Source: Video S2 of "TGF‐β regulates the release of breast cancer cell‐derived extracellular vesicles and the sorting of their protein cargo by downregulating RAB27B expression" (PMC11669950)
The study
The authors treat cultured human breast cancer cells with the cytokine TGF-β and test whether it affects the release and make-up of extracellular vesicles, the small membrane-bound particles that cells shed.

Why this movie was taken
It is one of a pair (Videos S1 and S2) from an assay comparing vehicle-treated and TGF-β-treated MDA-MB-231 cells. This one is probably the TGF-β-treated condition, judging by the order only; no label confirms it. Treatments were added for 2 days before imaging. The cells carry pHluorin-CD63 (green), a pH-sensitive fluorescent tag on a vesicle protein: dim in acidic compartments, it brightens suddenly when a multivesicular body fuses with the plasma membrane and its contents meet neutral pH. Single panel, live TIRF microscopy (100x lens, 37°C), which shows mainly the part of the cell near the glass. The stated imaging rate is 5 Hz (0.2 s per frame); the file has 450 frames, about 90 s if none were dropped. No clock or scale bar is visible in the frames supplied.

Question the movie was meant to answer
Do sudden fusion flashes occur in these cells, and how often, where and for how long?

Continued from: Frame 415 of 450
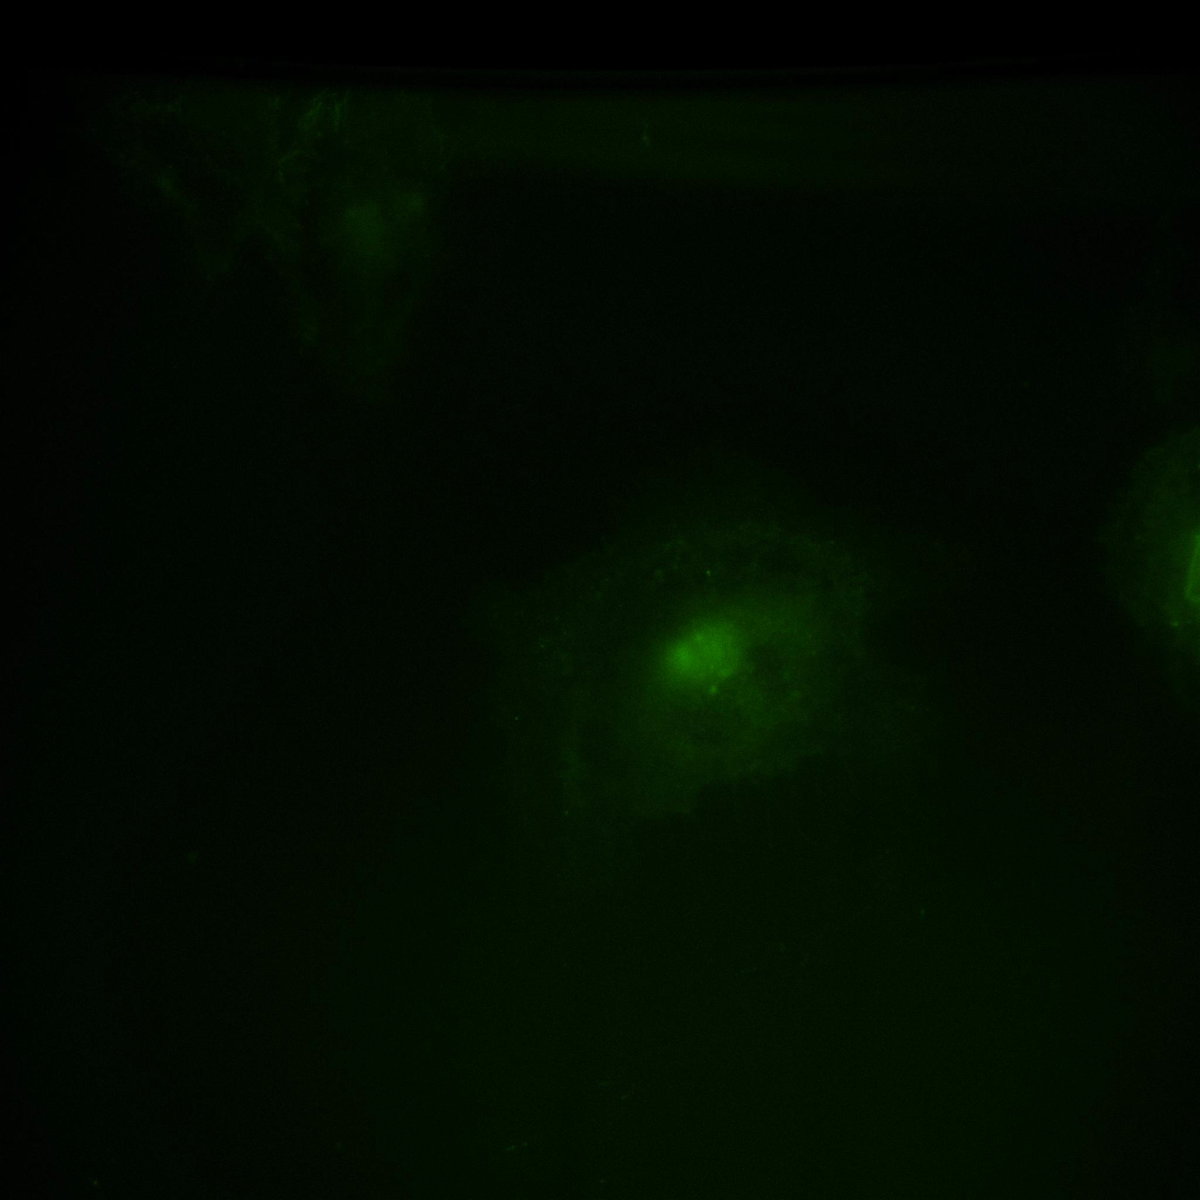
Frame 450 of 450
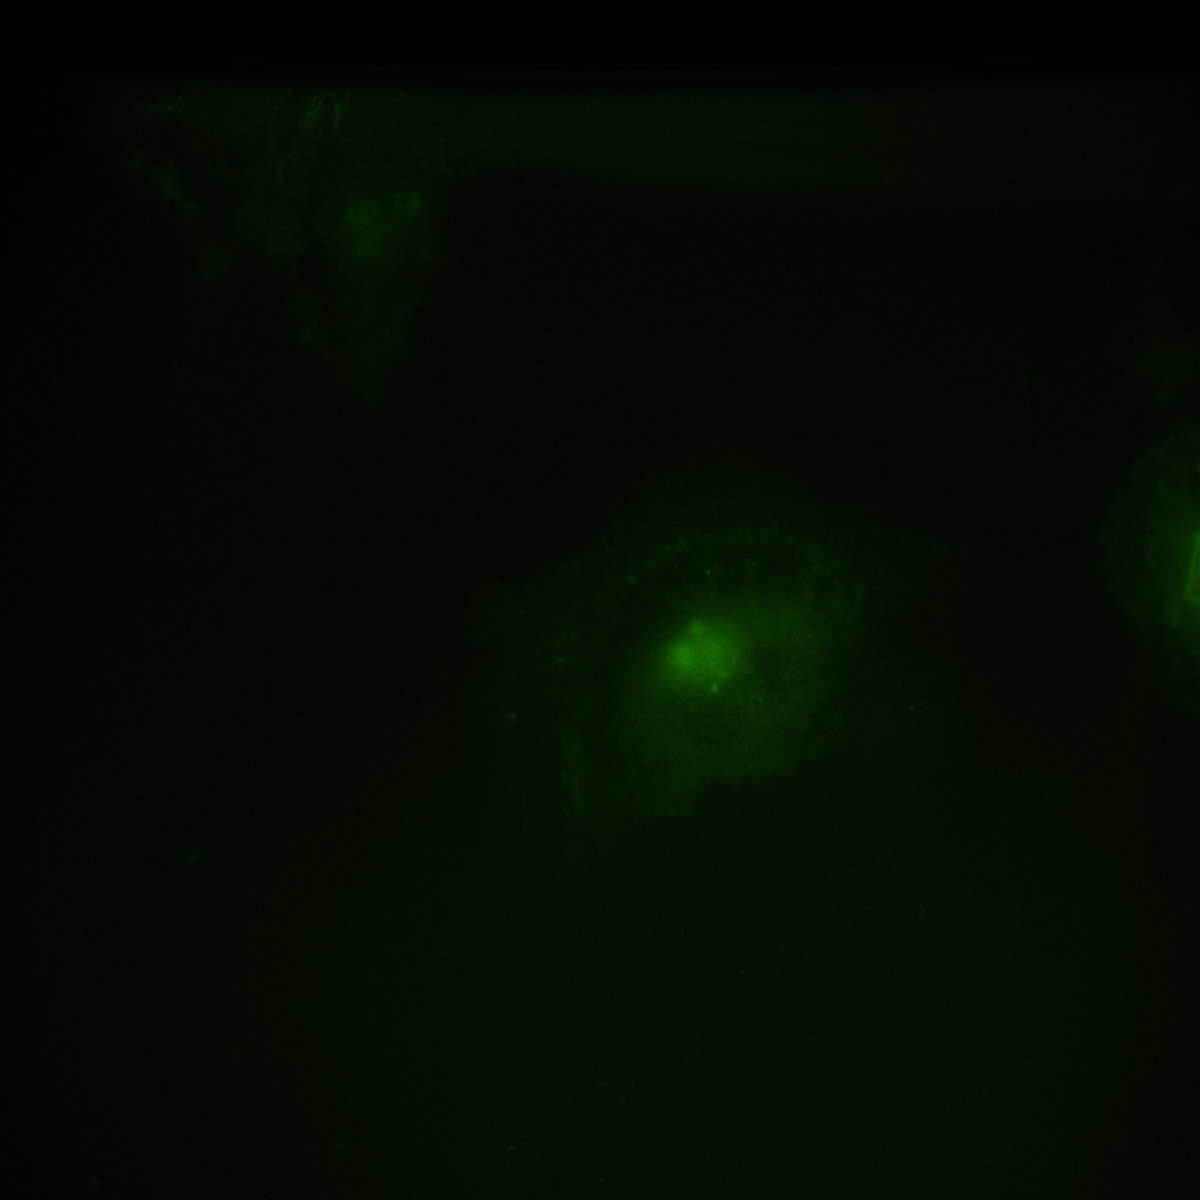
The cells end the recording with no new convincing multivesicular body fusion. In the bright neighbour, the punctum that lit near the lower margin falls to about half its brightness by 84 s and then sinks toward the background without travelling. A life of at least 7 s at one site keeps it among the better fusion candidates, with exosomes probably dispersing slowly from beneath the cell.

A CD63 punctum near the older one in the central cell's upper periphery creeps sideways along the cell edge between about 82.8 and 89.8 s, turning sharp and soft as it goes. Such travel suits a carrier already at neutral pH, or a mobile vesicle under the cell, better than a body fused at a fixed site. A granule also moves outward through the upper rim of the perinuclear mass and grows clearer from about 87 s, which favours organelle movement over sudden de-quenching. The left-margin spot still alternates between sharp and blurred.

Over about 90 s, the central cell and its bright neighbour give roughly a dozen sudden, fixed CD63 flashes, most lasting about a second or less and a few lasting several seconds. This movie alone cannot show whether TGF-β changes that rate.

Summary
These breast cancer cells load CD63 onto vesicles inside acidic multivesicular bodies, where pHluorin stays dim. Fusion with the plasma membrane opens a body to neutral medium, so the tag brightens as exosomes are released. Over about 90 s, the central cell and its bright neighbour gave roughly a dozen sudden CD63 flashes at fixed sites. The clearest lit in the bright neighbour at about 45.6 s (some 5 s long) and 76.8 s (at least 7 s), and in the central cell at about 46.4 s (some 3 s). Other CD63 spots were not fusions: vesicles bobbed at the margins of the faint neighbour (about 5 to 22 s) and the central cell, and particles drifted through the medium.

Actin-driven edge changes came early: the central cell's soft-edged lobe spread, then retracted by about 26 s, and its lower spike withdrew. From about 52 s, perinuclear CD63 looked rounder. Surface CD63 and cell-free deposits faded throughout; since those deposits cannot be re-acidified by a cell, bleaching probably explains most of this loss.

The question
Yes for the flashes, with limits on what they mean. The bright neighbour flashed at about 5.6, 19.0, 27.4, 45.6, 76.8 and 78.6 s, and the central cell at about 18.4, 31.8, 34.2, 35.4, 46.4, 48.4 and 68.2 s. Nearly all rose within 0.2 to 0.4 s without an approaching spot. Most lay toward the periphery, but one lit beside the perinuclear patch, whose glare could hide others. Lifetimes ran from about 0.4 s to at least 7 s, far below the mean of 106.55 s reported for CD63-pHluorin bursts in HeLa cells (PMC5839777). The shortest may therefore be small carriers adding CD63 to the membrane; the 68.2 s flash spread sideways as that predicts. The strongest evidence is the bright neighbour's punctum, absent just before 45.6 s, then fixed and slowly fading. The brighter spot in the central cell's lower lobe at 37.2 s moved and vanished within 0.4 s, so it is better read as a passing vesicle. The count is a minimum, because bright early membrane and later fading hide weak events. The paired recording also shows such flashes, more of them, but in a field with more and larger cells; with one field each and no label in the movies, no TGF-β effect can be inferred.

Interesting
1. Beaded CD63 tracks lie on bare glass below the central cell from frame 1. In migrating fibrosarcoma cells, similar pHluorin-CD63 trails are small extracellular vesicles in lines or along retraction fibres (PMC7190671), so exosomes left behind are a leading explanation; retraction-fibre remnants or migrasomes remain possible. Their presence is certain, their origin a guess. Longer imaging of migrating cells with a membrane dye and tetraspanin-4 would test this.

2. A punctum at the central cell's left margin, lit from the start, slides from about 45 s and then repeatedly sharpens and blurs. It could be a released vesicle tethered to the surface. Loss of tetherin cut surface exosomes about fourfold in HeLa cells treated to boost exosome output (PMC5033606), yet did not shorten CD63 fusion signals (PMC5839777), so tetherin is only one option. Confidence is moderate. Tetherin knockdown, gentle flow and a fixed-bead focus control would help.

3. Perinuclear CD63 becomes a rounder mass beside a darker region from about 52 s, and slightly outlasts the peripheral signal. Golgi or endosomal membranes may be rearranging, or deeper CD63 may bleach more slowly. Confidence is low. Golgi and endosome markers, confocal stacks and lower light doses would separate these explanations.

